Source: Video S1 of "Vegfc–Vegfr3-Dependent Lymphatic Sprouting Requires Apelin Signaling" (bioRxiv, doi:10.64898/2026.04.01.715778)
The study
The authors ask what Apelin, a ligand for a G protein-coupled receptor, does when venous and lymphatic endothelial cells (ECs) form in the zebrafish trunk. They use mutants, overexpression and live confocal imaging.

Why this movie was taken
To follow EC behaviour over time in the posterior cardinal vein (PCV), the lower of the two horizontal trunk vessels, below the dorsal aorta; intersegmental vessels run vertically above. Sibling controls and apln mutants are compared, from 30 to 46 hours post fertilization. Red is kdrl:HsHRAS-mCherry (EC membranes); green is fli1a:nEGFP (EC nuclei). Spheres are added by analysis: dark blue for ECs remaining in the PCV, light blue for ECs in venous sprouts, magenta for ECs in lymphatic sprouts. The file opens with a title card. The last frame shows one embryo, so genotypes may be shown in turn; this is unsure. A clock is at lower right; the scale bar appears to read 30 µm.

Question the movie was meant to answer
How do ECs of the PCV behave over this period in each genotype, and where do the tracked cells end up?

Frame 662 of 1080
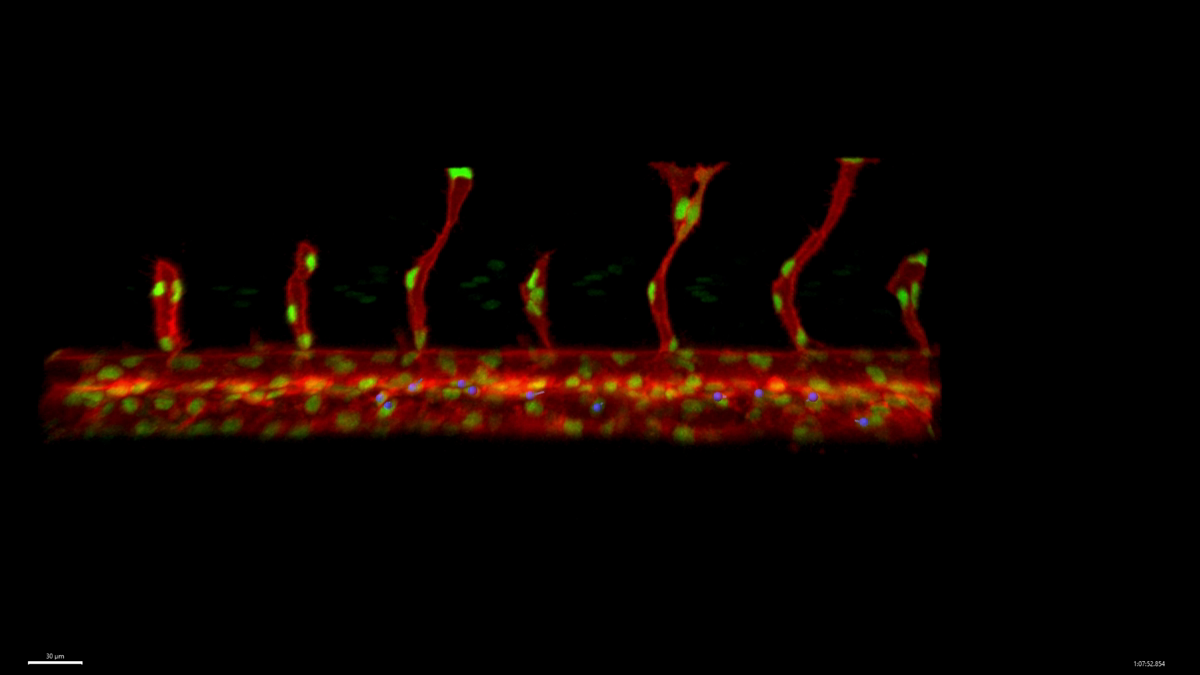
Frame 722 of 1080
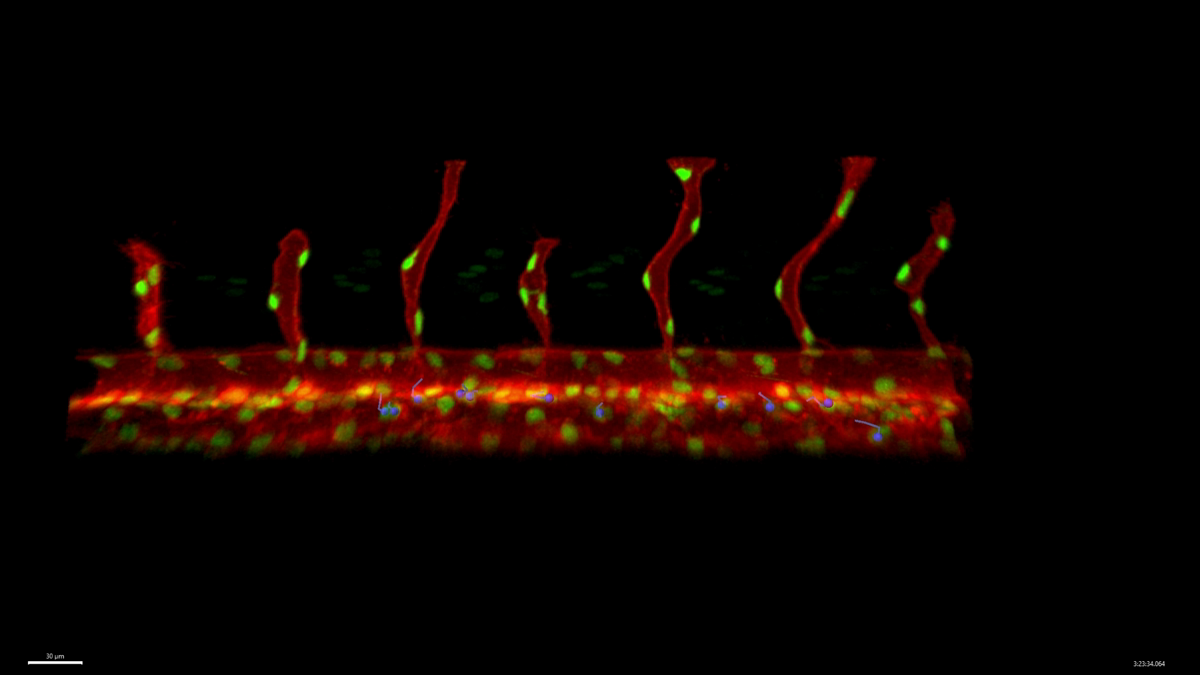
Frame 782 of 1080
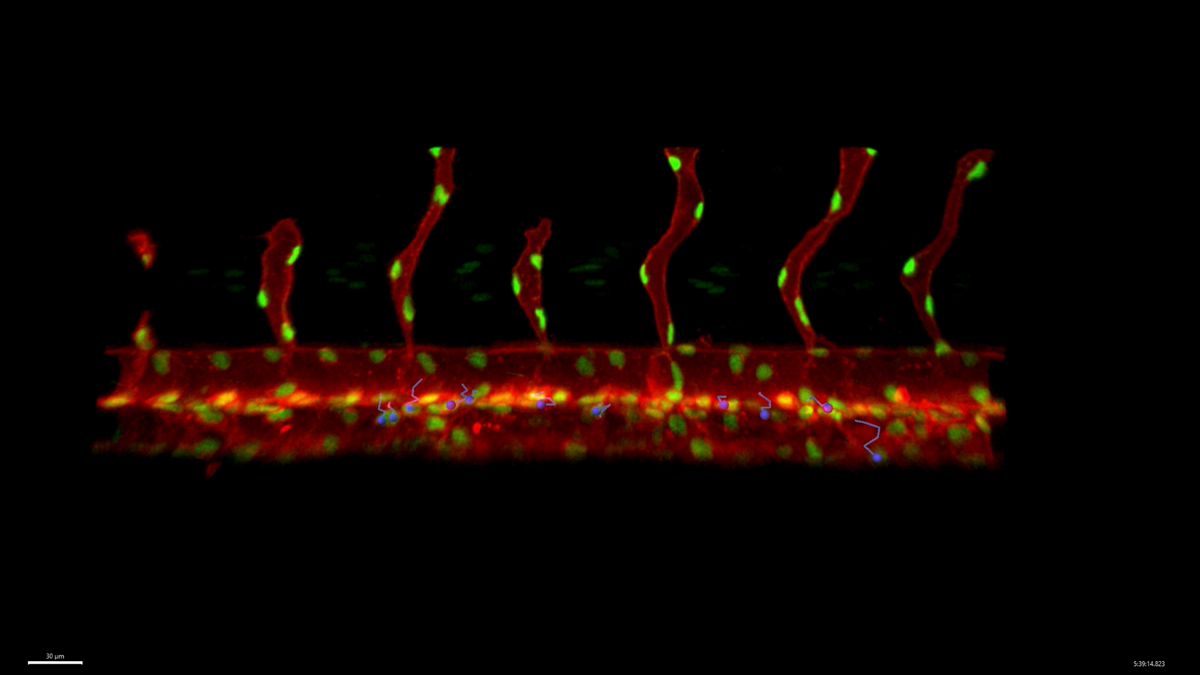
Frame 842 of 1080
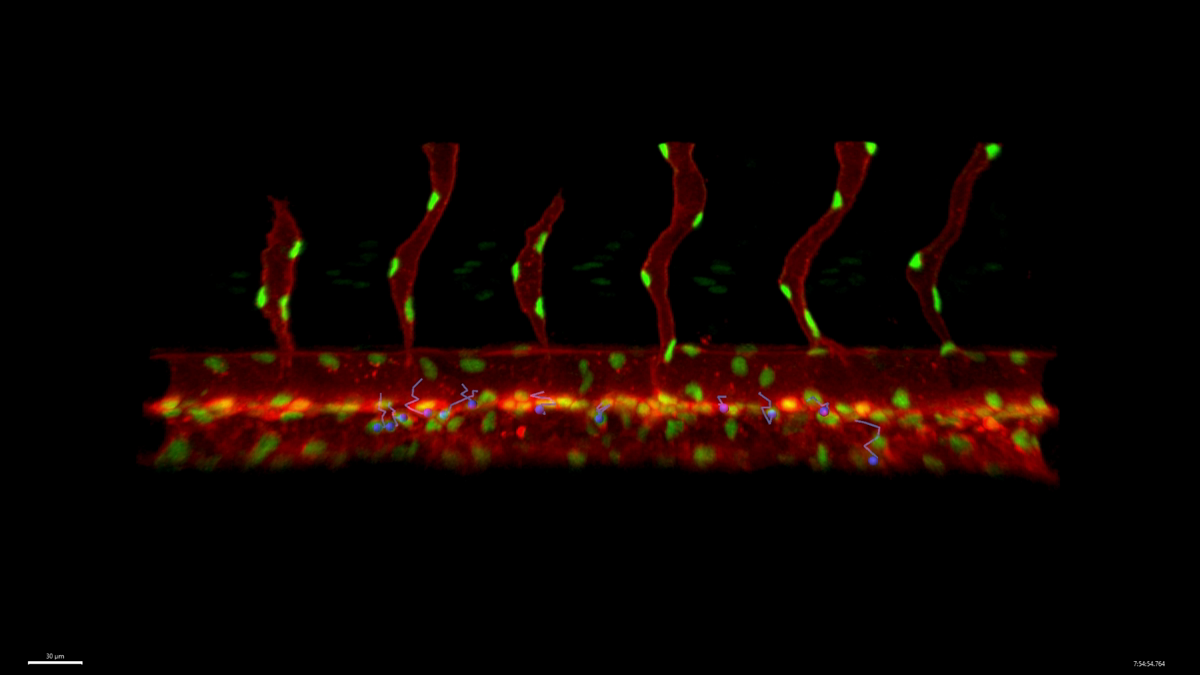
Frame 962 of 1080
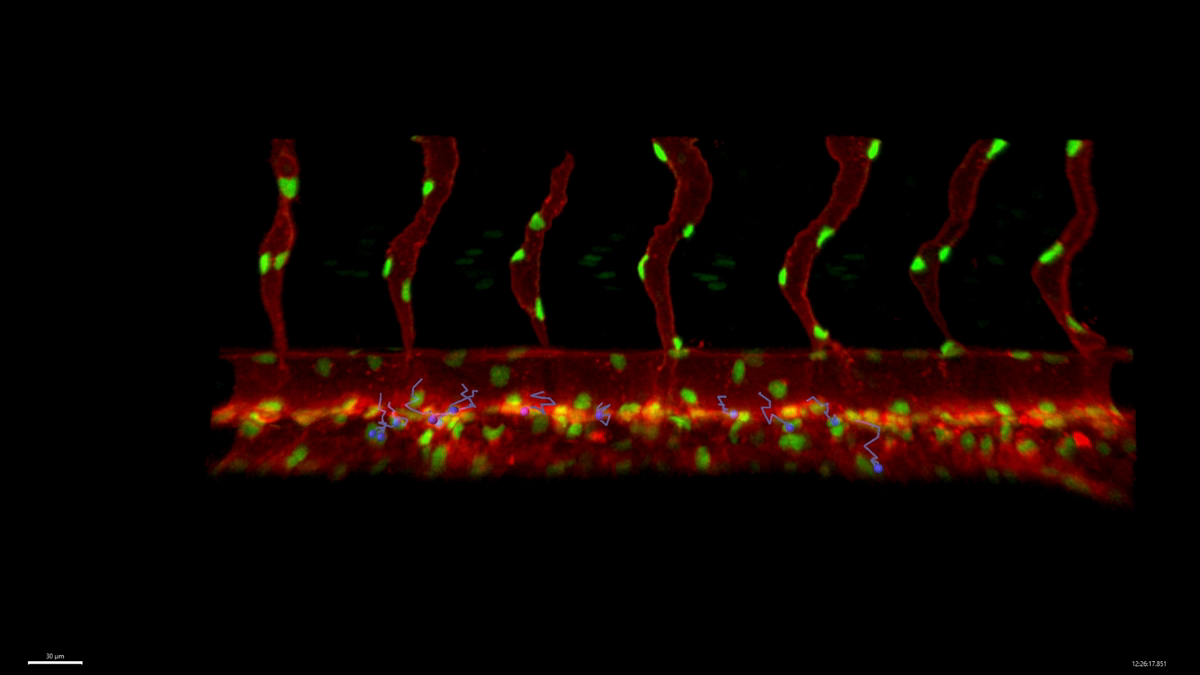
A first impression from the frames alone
Mutant PCV cells appear to start sprouts but do not hold them. Seen: a pointed process beneath the fourth vessel is present at 6:47 and gone by 7:54. Beneath the fifth, flank membrane becomes double-walled beside a nucleus at 5:39, thins to a strand by 7:54, and an untracked nucleus later rises about 10 µm and returns. Inference: Apelin may be needed to stabilise a protrusion or pull the cell body after it, rather than to start sprouting. Caution: the first embryo's far-end protrusion also shrank before regrowing, so retraction alone is not mutant-specific. What differs is that no lasting tracked departure follows.

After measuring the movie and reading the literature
Vein in Apelin mutant makes brief extensions
In the one filmed fish embryo lacking Apelin, one brief spike and one membrane strand lasting about four and a half to seven hours appear between the main trunk vein and the vessels above it while no vein cell is seen to leave, but one embryo filmed every 68 minutes cannot show whose membrane it is or that Apelin holds sprouts in place.

The decisive tests are missing. No file assigns the membrane to the PCV, resolves lifetimes below about two hours, or holds a second filmed mutant. The mechanism is untested.

PCV cells normally leave from about 36 hpf to make veins and lymphatics. The paper states that apln mutants fail to initiate this. The lead proposes that they start but do not hold.

Each genotype is one embryo sampled 15 times, every 68 minutes. After drift correction, one of three events holds as written. Beneath the fourth vessel a 10-12 µm spike stands on the PCV at 6:47 only. Beneath the fifth, a cone on the PCV meets the vessel root at 5:39. It thins but remains, plainly for five samples and measurably for seven. Whether it is then lost is unclear: a second strand from the root comes down at 12:26-13:34 and weak paths persist. The rising nucleus moves about 6 µm and cannot be linked securely; the nucleus beside the strand at 5:39 was already on the aortic flank. No mutant PCV nucleus was seen to leave.

The one genotype comparison the file allows went against the lead. Long strands number 1 in the mutant and 7 or 6 in the control, and the mutant one lasts as long as control ones. This fits fewer starts better than poor holding, though labelling differs and thresholds were chosen afterwards. Control filopodia also come and go before departure, and one raised control nucleus never leaves; the S2 control shows passing strands, and apln-intact embryos in Figure 2C have strands from ISV roots to the PCV. So transience and strands are not mutant traits.

The best reading is reduced but perhaps not absent sprouting in this embryo. The main rival for the fifth-vessel strand is ISV-root membrane. The published counterpart is close: in grb2b mutants PCV cells protrude, touch and retract, and in wild type most future arterial vessels are briefly joined by secondary sprouts.

The paper does not describe brief mutant protrusions. Its counts are not zero and exclude sprouts that do not pass the aorta. Figure 1G has unmarked flank strands in another mutant, Figure S2 does not, and Figure 4 has stubs at 120 hpf.

Verdict: partly confirmed; interpretation cannot be told. The narrow value is that 'failed to initiate' may be too strong for this one movie. It is at most a new case of a known kind.

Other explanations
1. ISV-root or aortic membrane. About 40% for the fifth-vessel strand, 15% for the spike. FOR: flank ridges under roots in both embryos; membrane in this column before 5:39; a second strand descends from this root. AGAINST: the cone is broadest at the PCV.
2. Fewer starts with ordinary lifetime, as the paper says. About 60% as the main difference. FOR: mutant 1 long strand, control 7 or 6; the mutant strand lasts as long as control ones at this threshold (7 samples against 4-8). AGAINST: control labelling is brighter and mosaic; embryos not matched.
3. Normal transience in any genotype. About 60% that turnover itself is normal (not exclusive of 2). FOR: control filopodia at x~480-510 come and go before the nucleus leaves, and a raised control nucleus near x~737 never leaves; S2 control; published wild type. AGAINST: no matched lifetimes.
4. Late but successful venous conversion, or stage delay: about 25%. FOR: mutant ISVs are shorter at time 0; the fifth root is still extending down at 12:26-13:34; mutants do form some veins (6.9%). AGAINST: no nucleus has moved up by the end.
5. Display or drift artefact: under 5% for the spike, about 10% for the fading of the strand. Aortic flank brightness is steady, but z cropping cannot be checked.

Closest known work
Nearest: PMC8205915 (opened), grb2b mutants. Same: PCV protrusion without egress, contact with an aISV not held, retraction; scored live (39.1% reduced activity, 54.4% none, of 184 positions in 23 mutants). Differs: gene. What is left as new: only the possible occurrence of this in an apln mutant, from one embryo.
PMC6737902 (opened): at least 77.5% of future aISVs in wild type (40 aISVs, 43 embryos) are transiently joined to secondary sprouts. Same kind of contact; there the sprout goes on to form lymphatics.
PMC6516831 (opened): maternal-zygotic yap1 mutants, specified progenitors, sprouts retract or loop. Differs: gene, stronger sprouts.
PMC8916774 (opened): apln mutants make fewer endocardial protrusions; number, not lifetime, in the heart.
PMC7567607 (opened): Apelin receptor mutants have slow ISV sprouts and few filopodia; not the PCV.
Not opened, seen in search: PMC6294260, PMC7904002, PMC10900589. Kim et al. (the paper's ref 23, Apelin in lymphatics) was not found and not read.

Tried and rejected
Rejected: that the fifth-vessel strand was gone or only a remnant by 7:54. Rejected: my own first claim that the contact is shown to be lost, since a second strand and weak later paths remain. Rejected as a genotype test: isolated peaks (14 mutant, 7 control), because many are unchecked and may be nuclei, puncta or vessel roots. The bridge map gave about 1 false bridge above 0.03 per 550 px and sample, so only strong or persistent ones were used; the chain threshold of 0.1 was chosen after seeing the data, and at 0.06 the mutant has 4 chains of 4 or more samples and the control 9, same direction. Nuclear linking across 68 min gaps was not trusted. Figure 1G was not accepted as proof.

